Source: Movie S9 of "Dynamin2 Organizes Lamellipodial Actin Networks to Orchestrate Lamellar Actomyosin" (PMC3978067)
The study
The authors deplete the large GTPase dynamin2 from cultured human U2-OS osteosarcoma cells with siRNA, put back normal or mutant rat dynamin2, and film actin networks near the edge of living cells.

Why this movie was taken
It is part of testing whether the rate of GTP hydrolysis by dynamin2 matters. Two dynamin2-depleted cells are shown, each expressing a GFP-tagged mutant: T141A (left; reported to hydrolyse GTP faster than normal) or S61D (right; reported to hydrolyse it more slowly). Each also expresses mCherry-α-actinin, a marker of actin filaments. Top row: merge, mutant dynamin2 green and α-actinin red. Middle row: mutant dynamin2 alone, grey. Bottom row: α-actinin alone, grey (labelled mCh-actinin). Images are from a single focal plane, one every 3 s; playback is 60 times real time. No clock or scale bar is visible in the frames supplied.

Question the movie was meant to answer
Where is each mutant dynamin2 found in the cell, relative to the cell edge and to α-actinin, and does this change over time?

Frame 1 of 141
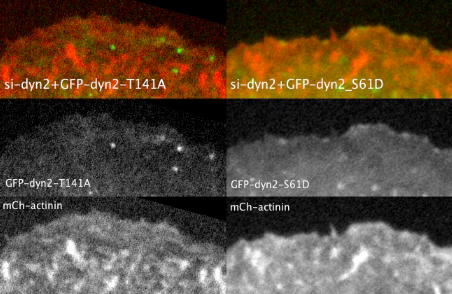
At the edge of a crawling U2-OS cell, branched actin polymerises against the membrane to form a thin lamellipodium. Behind it, in the lamella, filaments are reorganised into bundles and arcs, many anchored at adhesions. α-Actinin crosslinks these filaments, so its signal follows their density and bundling. Dynamin2 assembles into helices that hydrolyse GTP to cut endocytic vesicles free, and in other work it also binds and helps remodel actin. With most endogenous dynamin2 depleted, each cell relies largely on its mutant, so the comparison asks whether hydrolysis rate affects where dynamin2 resides and for how long.

At the start, both cells have a dim α-actinin meshwork reaching the edge and brighter, elongated clusters behind it, probably bundles near adhesions. T141A is mostly faint and diffuse, with a few sharp puncta just behind the margin that do not coincide with the brightest α-actinin; these are probably clathrin-coated pits or other endocytic sites. S61D fills the cytoplasm more strongly, with softer puncta deeper in and a slight enrichment along the bulging margin, where α-actinin is also raised. A small α-actinin-rich spike beside that bulge carries little S61D. Expression level and cell thickness could contribute to this difference, and one frame cannot show turnover.

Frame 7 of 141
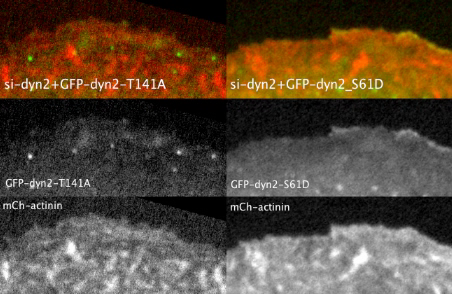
The S61D cell extends its lamellipodium sideways over 18 s: the bulge widens until its shoulder reaches the small spike, which shortens and becomes the bulge's sharp corner. S61D concentrates in thin strips at this shoulder and along the opposite flank, where a small lobe pushes out, while the crest it earlier lined now carries less. The enrichment thus seems to follow active protrusion, probably through binding to new actin or its partners at the membrane. α-Actinin extends into the same regions but more broadly, so local thickness alone is a less likely explanation. Deeper S61D puncta and the main α-actinin bundle persist.

T141A forms no comparable rim, though this cell's edge also advances little. Its puncta turn over: a new one brightens within about 6 s while two earlier ones dim, as expected of dynamin assembling and leaving at endocytic pits. Hazy T141A patches also develop behind the margin, without matching α-actinin clusters; their nature is unclear.

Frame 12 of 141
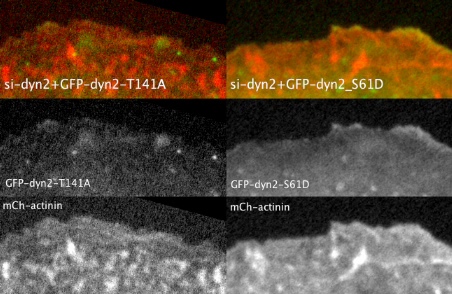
Protrusion in the S61D cell breaks into two zones: the broad bulge becomes two rounded lobes with a shallow dip between them. S61D stays concentrated along the lobes' margins, most strongly on the advancing flank, and is weaker in the dip, which supports its link to local protrusion. α-Actinin instead sharpens into a rib running back from the corner and an oblique band behind the first lobe, neither matched by S61D. New lamellipodial actin is probably being gathered into bundles that this mutant does not follow. Two deep S61D puncta persist and a fainter one appears nearer the edge.

T141A also enriches faintly where a small lobe pushes out, so the mutant with fast hydrolysis can reach a protruding margin too. One T141A punctum beside the brightest α-actinin cluster flares and fades within about 12 s, and another disappears within about 6 s, consistent with brief endocytic recruitment, while one nearer the flank persists. The hazy patches remain, one becoming more compact, so they are longer-lived than these puncta.

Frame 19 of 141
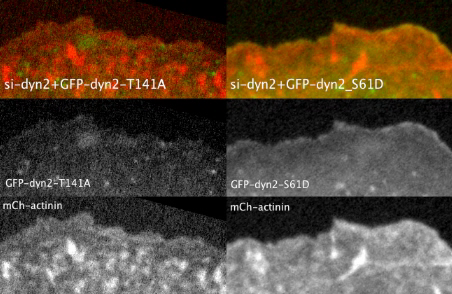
The S61D cell keeps pushing its second lobe outward and rounds its crest over these 21 s, while the dip smooths into a continuous slope from the corner. S61D contracts from a broad band into a thin rim following the advancing crest and flank. Beside the corner, a previously smoother edge ruffles into small lobes; a short S61D strip flares there and weakens within several seconds. Slow hydrolysis therefore does not lock S61D at one site: it probably exchanges as protrusion zones shift. α-Actinin loses its oblique band and gathers beneath the new slope, while its rib and main bundle persist. The deep S61D puncta remain, and another sharpens behind the second lobe.

The T141A cell also pushes out a small lobe, with only weak T141A at its margin. Two sharp puncta near the flank fade, among them the one that had lasted since the start. The hazy patch on that side also breaks up while the other remains, so these patches too differ in lifetime.

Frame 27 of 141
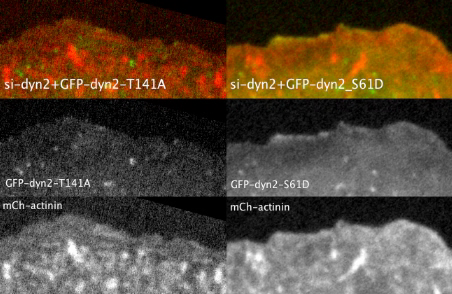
The S61D cell shifts its protrusion to the ruffled margin beside the corner, which pushes out into a flatter shelf over these 24 s. S61D gathers there within the first 9 s, as short segments that largely join into a strip and stay at the front as it advances. The rim on the second lobe's crest and far flank meanwhile weakens. This fits recruitment to whichever membrane is assembling actin, with exchange despite slow hydrolysis. Just behind the shelf S61D is low, whereas α-actinin fills the new lamellipodium, so thickness alone does not explain the strip. The α-actinin rib fades as the corner blunts, but its inner cluster and the main bundle persist. Some deep S61D puncta last throughout; one behind the second lobe fades.

The T141A cell spreads its small lobe into a broader front, leaving faint α-actinin streaks behind it, probably actin being gathered into arcs. T141A lines this front only weakly, and the remaining hazy patch largely disperses. A new bright punctum appears within 9 s and dims but remains, so not every T141A assembly is brief.

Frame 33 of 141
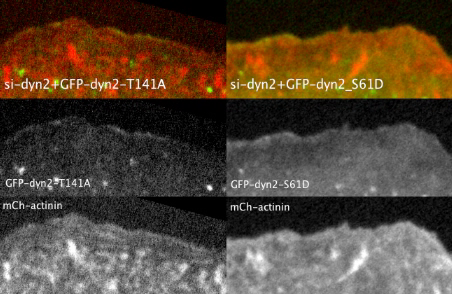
The T141A cell now extends its flank, and T141A becomes a true rim there. The uneven margin beside the broad front fills out into a smoother edge; T141A appears as scattered points at this edge after about 9 s, then joins into a thin, nearly continuous line by 18 s. α-Actinin enters the new lamellipodium without an equally sharp rim, so fast hydrolysis does not prevent recruitment to protruding membrane. A hazy patch behind the flank disperses before the rim strengthens, though no transfer between them can be seen.

Farther back, one T141A punctum appears within about 9 s and becomes very bright, probably a large endocytic assembly, while the older persistent one fades further.

The S61D cell rounds its shelf into a lobe, beside which a shallow dip opens. S61D weakens in that dip and on the old crest, but lines the lobe and its outer flank, again shifting with edge activity. The main α-actinin bundle persists.

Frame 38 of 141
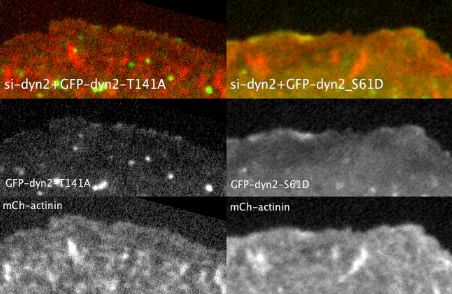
The T141A cell goes through a burst of new assemblies: at least five T141A puncta appear or brighten behind the margin within 15 s, some between consecutive frames. One under the small lobe appears within 6 s and then dims, as another forms at the edge of the brightest α-actinin cluster. A deeper one grows and elongates, perhaps through clustering of neighbouring endocytic sites. Fast hydrolysis therefore still permits rapid, bright assembly. Meanwhile T141A's rim on the flank breaks back into scattered points, so that line was short-lived, while the broad front pushes up into a blunter lobe with only weak T141A.

The S61D cell fills the dip beside its rounded lobe. S61D is faint there at about 9 s and a bright strip by 12 s, as the notch smooths out, again appearing where the edge is advancing. α-Actinin also rises in this strip, so a local ruffle or fold could add to the signal here. S61D at the far lobe's outer corner peaks at about 9 s, then weakens. The deep puncta and main bundle persist.

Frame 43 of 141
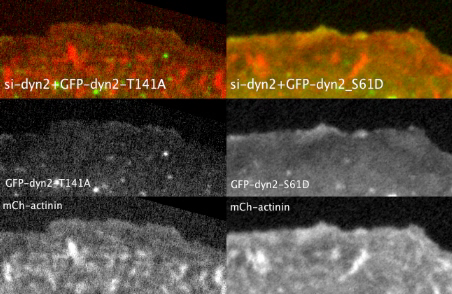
The T141A cell turns over the brightest members of its recent burst within 15 s, while newer puncta keep their total number about level. The very bright deep flank assembly holds for about 6 s, then dims step by step to near background. The elongated one resolves into two spots, of which one remains, supporting a cluster of neighbouring sites. A new punctum appears nearer the edge by about 9 s and brightens while its neighbour fades. This suggests large T141A assemblies can also come apart quickly, probably by disassembly after scission, though vesicles leaving the focal plane would look similar. The flank meanwhile advances as a scalloped shelf filled with diffuse α-actinin, bordered by only a faint, broken T141A rim.

The S61D cell moves its protrusion sideways: the rounded lobe flattens as a small peak rises beside it by 12–15 s. S61D shifts into that peak, with α-actinin gathered broadly behind it, so folding could still contribute. Farther along, an S61D spot appears at the margin within 6 s and widens into a short strip with only modest α-actinin, favouring true local recruitment there.

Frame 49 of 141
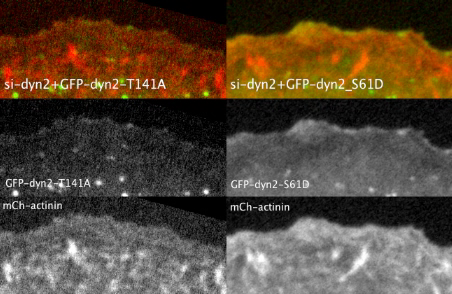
The S61D cell broadens its small peak into a rounded lobe, spreading mainly away from the outer corner of the neighbouring lobe over 18 s. S61D follows as a thin rim along the crest and new shoulder by about 12 s, then becomes more diffuse inside the lobe. α-Actinin fills the lobe broadly, so a thicker ruffle may contribute to that later haze. The neighbouring S61D spot dims as its bump flattens, while a fresh one appears beside that outer corner, the corner meant from here on, in the last 3–6 s without a matching α-actinin cluster. This again favours exchange with local edge activity.

The T141A cell pushes its front into a dome while its flank shelf slopes back. T141A marks the crest only as transient points. Its bright flank punctum dims over about 15 s, consistent with disassembly or vesicle departure. Two puncta brighten deep beneath the front within 6–9 s and remain. The deep flank assembly that had just faded also returns at the same place within about 9 s, so assembly continues away from the protruding edge, partly by reuse of a site.

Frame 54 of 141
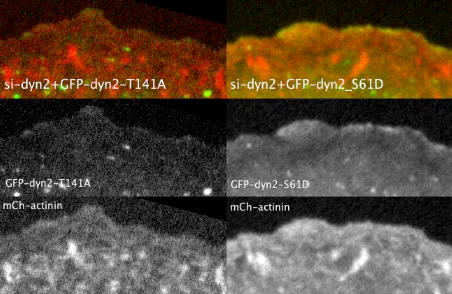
The S61D cell now protrudes on two fronts. Its rounded lobe spreads farther sideways, with S61D first concentrating on the advancing shoulder within 3-6 s and then filling the lobe more broadly, as α-actinin does; a thicker ruffle could add to that later signal. Between the lobe and the corner, the wavy margin pushes out and smooths, and separate S61D spots give way to a thin strip by 12-15 s. α-Actinin fills this shelf without an equally sharp rim, again favouring local recruitment at the advancing membrane. An S61D punctum also emerges behind the quieter margin over 6-9 s, probably a new endocytic site, while deep puncta persist.

The T141A cell narrows its dome into a pointed peak. T141A lines the crest as a short, broken strip for about 9 s, then becomes hazier in the α-actinin-filled tip, so it does follow protrusion, but weakly. Two bright, deeper neighbours lose about a third to a half of their signal together within 3 s and most of it by 6 s, while other puncta hold steady and one nearer the front brightens over 12 s. A shift of focus would have dimmed them all, so these two sites probably share their timing while the rest keep their own.

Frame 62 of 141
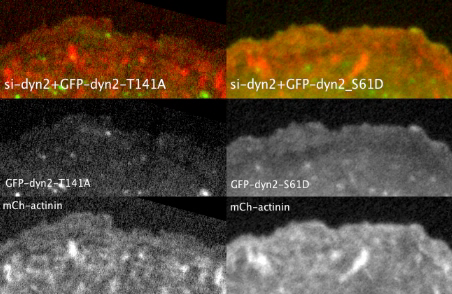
The S61D cell shifts its protrusion from the rounded lobe to the corner of the shelf. The lobe draws back slightly and its margin turns uneven as S61D fades there. Along the shelf, S61D gathers into a short, bright strip by about 12 s, then weakens. A small spike at the corner fills out into a rounded shoulder, where S61D becomes concentrated by 21-24 s. α-Actinin also rises modestly at this shoulder, so a fold may contribute, but the rapid handover again suggests exchange despite slow hydrolysis. An inner S61D punctum appears by 9 s, peaks near 15 s and dims, showing that this mutant's assemblies are not all long-lived.

The T141A cell lowers its peak and spreads it into a blunt lobe. T141A leaves only weak crest signal and some haze behind it. A punctum emerges beside the lobe's base within 3 s, all but fades at 12 s, flares again by 15 s and stays to the end as an older neighbour fades, so recruitment probably repeats at one endocytic site. The brightest deep T141A assembly lasts most of the interval, dimming only at the end.

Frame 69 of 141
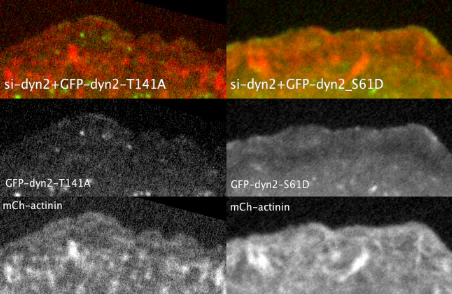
The S61D cell advances its corner shoulder and outer flank, turning the indented flank into a smooth slope over 21 s. The earlier S61D spot at the shoulder fades within 6-9 s. A thin S61D rim then forms along the crest by about 15 s and brightens down the advancing flank, so the mutant is probably recruited again at new sites of actin assembly. α-Actinin develops a fine rib running inward from the shoulder, without matching S61D, again suggesting that lamellipodial actin is bundled without this mutant. The old lobe meanwhile keeps drawing back with little S61D at its margin; the notch beside it grows shallower because its neighbours retreat to its level, so low S61D again goes with a margin that is not advancing. A deep S61D punctum brightens by 15 s and then elongates, perhaps as neighbouring sites merge or move.

The T141A cell rounds its lobe into a dome with a faint, partial T141A rim. The punctum beside the lobe's base dims by 9 s, flares at nearly the same place by 15 s, then becomes diffuse, suggesting an endocytic hotspot used repeatedly. Two more puncta appear nearby, one only in the last 6 s.

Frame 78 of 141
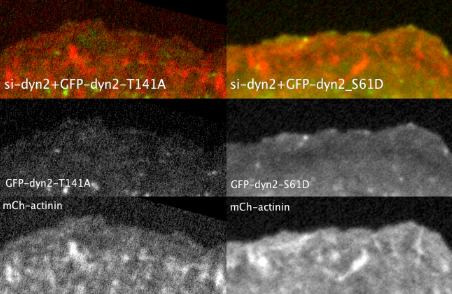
The S61D cell keeps withdrawing its old lobe, the largest retreat of this margin so far. The crest breaks into small scallops, and as the edge comes back over the lobe's α-actinin, over the last 6-9 s that α-actinin condenses into an oblique band running from the inner cluster to the edge, probably lamellipodial actin being bundled as the lobe collapses. A sharp S61D spot appears where the band meets the margin, with a faint tail along the band, perhaps an endocytic site or small fold; most of the band is not outlined by S61D. At the corner, S61D leaves most of the flank and marks a small new peak, while the α-actinin rib sharpens without it. A deep S61D punctum appears within 6 s and is gone about 12 s later, so slow hydrolysis still permits brief assemblies.

The T141A cell flares three or four puncta beneath its dome within 6 s and loses nearly all of them by 24 s, leaving haze; one at the dome's side persists. The punctum beside the dome's base is among them, brightening once more at 6-9 s before it disappears. Meanwhile the dome flattens and the notched flank evens out, mostly by exchange between its bumps and notches; its margin begins to advance as a whole only in the last few seconds, and T141A is still sparse there.

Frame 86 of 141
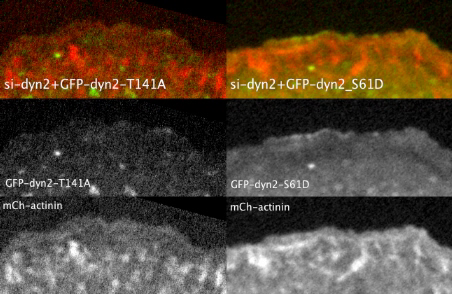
The S61D cell ends its retreat and restarts protrusion where its old lobe had been scalloped: a small bump rises there by about 12 s and broadens into a rounded lobe. S61D gathers as a thin strip along this crest and along the neighbouring slope, which has stopped withdrawing but barely advances, while fading from the corner peak and outer flank. S61D may therefore mark renewed actin assembly even where rearward flow cancels net advance. The sharp spot where the oblique band met the margin fades over about 12 s. The α-actinin band now lies behind the new lobe, roughly parallel to the edge, probably as an arc left by the collapsed lobe. A faint S61D haze overlies it, weaker than the new rim and without the band's crisp outline, so some mutant stays with this condensed actin. In the last 3 s a bright S61D punctum flares deeper in, away from the main bundle, so slow hydrolysis does not prevent abrupt assembly.

The T141A cell pushes a second lobe from its flank by 9 s, then partly fills the notch between the lobes. T141A lines this lobe faintly, later concentrating at its outer shoulder. The persistent punctum dims, then flares within 6 s, suggesting renewed recruitment at one site. Two large deep assemblies brighten by 9 s, then spread and weaken, perhaps dispersing clusters.

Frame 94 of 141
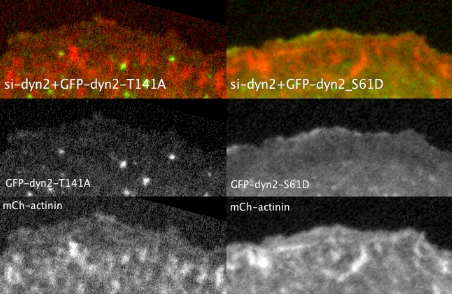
The T141A cell assembles a new set of endocytic-like sites while its edge protrudes elsewhere. One T141A punctum near the flank appears by about 12 s and brightens; another emerges deeper, and a faint central one grows into one of the brightest. The large deep assemblies disperse or shrink, whereas the recurrent punctum almost vanishes by 9-12 s and returns at nearly the same place by 21 s, again suggesting reuse of a hotspot. Meanwhile the front extends a small spike by 12 s that broadens into a peak. T141A at its tip is weak and α-actinin rises too, so folding may contribute. The flank on the far side of the dome also advances, and a thin T141A strip lines it in the last 6 s without an α-actinin rim.

The S61D cell broadens its renewed lobe. S61D forms a nearly continuous crest rim by 9-12 s, then weakens on top while persisting on the side away from the corner. The bright deep S61D punctum disappears between 3 and 9 s, probably by disassembly or vesicle departure, so slow hydrolysis does not prevent rapid loss. At the corner, α-actinin sharpens into a spike with little S61D. The arc persists and drifts slowly rearward as its S61D haze thins, and the main bundle stays.

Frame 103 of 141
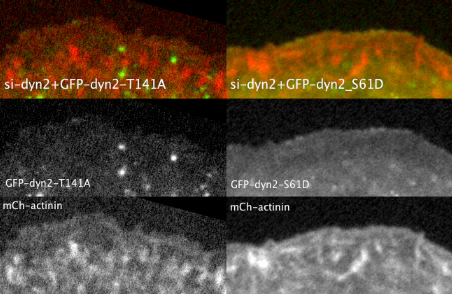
The S61D cell moves its protrusion from the renewed lobe toward the corner, filling the dip between them until the margin is one smooth convex front by about 15-18 s. S61D leaves the lobe's far side, where the edge settles back slightly, and forms a thin rim along the newly filled margin and outer flank. By 27 s that rim is weak too, so enrichment again seems to accompany active advance and then decline. α-Actinin's spike stays at the corner as the tip of a rib running inward, still jutting slightly from the margin and bare of S61D. The older arc drifts farther rearward and fragments, with only a trace of S61D; the main bundle persists.

The T141A cell broadens its peak into a dome with only scattered T141A at the crest. The punctum beside the brightest α-actinin cluster vanishes between 3 and 15 s. The central assembly dims, elongates and brightens again by 21-27 s, suggesting repeated recruitment or neighbouring sites. A new punctum nearer the edge appears within 3 s, at about 21 s, and quickly brightens, so fast hydrolysis still allows abrupt assembly.

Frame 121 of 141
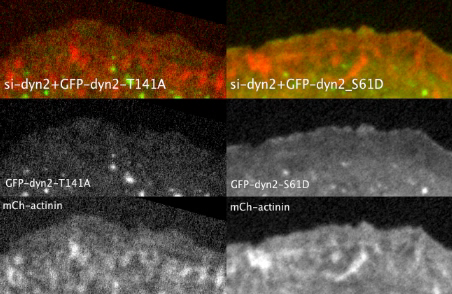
The S61D cell hands its protrusion from the corner back toward the middle of the front over 54 s. S61D first returns as a bright rim over the corner lobe by 9 s, sharper than the α-actinin there. By 18 s a dip separates this lobe from its neighbour, whose flank gains its own S61D strip. The corner lobe then stops advancing, becomes hazy and loses S61D, while a small S61D-marked peak arises on the neighbour by 36 s. The dip fills, and a bump enriched in both S61D and α-actinin stands there by 54 s, so folding may contribute. The corner's α-actinin rib blurs; the main bundle persists. A deep S61D punctum becomes very bright within 3 s, at about 45 s, and stays so, an abrupt assembly despite slow hydrolysis.

The T141A cell replaces nearly all its bright puncta. The central pair largely disappears between 9 and 18 s; the flank punctum elongates, resolves into two spots by 27 s and is gone by 36 s, probably neighbouring endocytic sites disassembling. New central assemblies follow, while the dome sharpens and rounds again and the flank on its far side draws back, with little T141A rim on either.

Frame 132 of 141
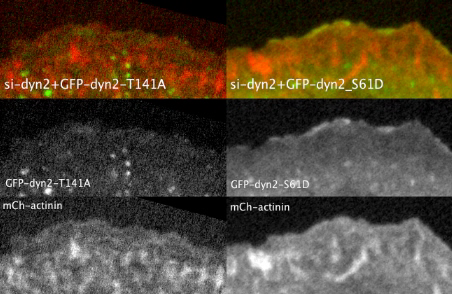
The S61D cell runs two protrusions in succession. Its corner advances first: S61D concentrates at the tip by 6 s, spreads along the crest and outer flank by 12 s, then turns hazy and largely leaves the crest by 27 s, once the corner has stopped advancing. The margin beside it is left behind as a deeper dip, then advances faster: an S61D spot appears there by 27 s and becomes a strip by 33 s. The middle lobe also pushes out and broadens, its S61D rim sharpening on the side away from the corner. α-Actinin shows no equally sharp strip at the dip or that slope, so folding alone is unlikely; recruitment to renewed actin assembly is more probable. α-Actinin ribs behind both lobes lack matching S61D. The very bright deep S61D punctum begins to dim by 12 s and is gone by about 18 s, while a separate, weaker punctum beside it persists.

The T141A cell draws its dome back while the shoulder beside it moves out slightly, which evens the margin, and neither part carries much of a rim. Its central puncta are replaced by a small group by 27–33 s, while a deeper one stays very bright throughout, again indicating independently timed endocytic sites.

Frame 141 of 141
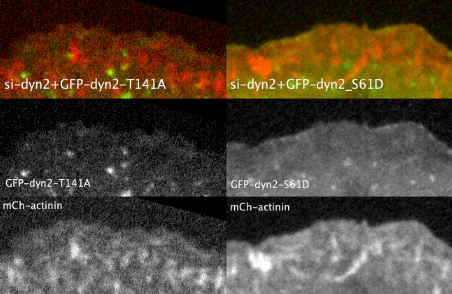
The S61D cell lets its rim decline as the middle lobe finishes widening and its crest begins to draw back. S61D thickens along the lobe's advancing flank at 3 s, turns hazy as that flank squares into a blunt shoulder by 9 s, and is mostly gone from the crest by 15 s. A thin rim remains lower on the flank, then weakens. The dip's strip fades and a finer line follows the slope toward the corner, which rounds into a lobe. The narrow notch left between the lobes carries little S61D, while α-actinin fills both lobes and its main bundle persists. Slow hydrolysis thus still permits repeated gain and loss at protruding membrane.

The T141A cell loses more than half of its bright deep punctum within 3 s, leaving a dim remnant. The central column is replaced: one site flares by 15 s and dims, a neighbour becomes brightest by 27 s, and another appears beside the main α-actinin cluster by 18 s. The dome keeps withdrawing, and its margin has almost no rim.

Across the movie, both mutants line advancing margins and form transient puncta in similar numbers. S61D rims and T141A puncta catch the eye partly because S61D is the brighter, smoother signal and T141A stands on a dim background; expression level and the use of one cell each limit attributing any difference to hydrolysis rate.

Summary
Branched actin probably drives the protrusions at both cell edges, while α-actinin crosslinks filaments behind. Over 7 min the S61D margin swings out and back about twice and ends slightly forward; the T141A margin also cycles and ends slightly withdrawn. Main α-actinin clusters shift little, probably near adhesions. In the S61D cell finer α-actinin features move rearward from the edge and slow to about a third of that speed deeper in, like the lamellipodium-to-lamella slowdown in other cells (PMC2535565).

In the S61D cell, dynamin2 fills the cytoplasm and forms thin rims that move with protrusion: on the bulge at 0 s, the spreading lobe and shelf at about 160 s, and the renewed lobe at 280 s. Rims often turn hazy and fade within tens of seconds, as advance stops. From about 155 to 240 s one lobe collapses, and its α-actinin condenses into an arc that keeps a faint, declining S61D haze; ribs at the corners lack S61D.

In the T141A cell, dynamin2 appears mainly as sharp puncta, probably endocytic sites. A burst near 110 s loses its brightest members by 126 s as others replace them. A thin T141A rim forms on the flank near 96 s, then breaks up within 15 s. S61D puncta are about as numerous. Median lifetimes are similar, about 15 s for T141A and 11 s for S61D, with a few above 1 min in each.

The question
The movie answers this partly: it shows location and change clearly for these two cells, but not whether hydrolysis rate matters. Both mutants occupy puncta behind the edge, generally away from bright α-actinin clusters, and rims at advancing margins (frames 33, 54, 94). Relative to the cytoplasm just behind, rim signal rises from fast retreat to fast advance by about 25% for S61D and 17% for T141A, lagging edge motion by about 6 s, while α-actinin hardly changes. A wild-type rescue cell (Movie S2) shows the same rims and puncta, rising about 23%. The T141A rim looks weaker partly because the whole signal is dim and noisy. Both distributions change within seconds. One cell per mutant, unequal diffuse signal, possible residual normal dynamin2 and a single focal plane limit the comparison.

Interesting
1. S61D rims peak several seconds after the edge moves fastest and fade once it stops; a margin that only halts its retreat can also gain a rim (frame 86). Dynamin2 may follow actin assembly rather than net advance. I am fairly confident of the pattern, not the cause. Kymographs with an Arp2/3 or cortactin marker and a volume marker would test timing and exclude folding.

2. The arc formed from the collapsing lobe keeps some S61D for tens of seconds, whereas corner ribs have none. Dynamin2 may be lost gradually as lamellipodial actin is bundled. The separation at ribs is clear, the mechanism speculative. Actin speckle tracking and FRAP of both proteins could test it.

3. A T141A punctum beside the dome flares about four times at nearly the same place between about 162 and 216 s, and one at the dome's side fades and returns twice later. This could be an endocytic hotspot, repeated attempts at scission, or neighbouring pits; focal drift is less likely where other puncta hold steady. TIRF imaging with clathrin and a pH-sensitive scission assay would distinguish these.

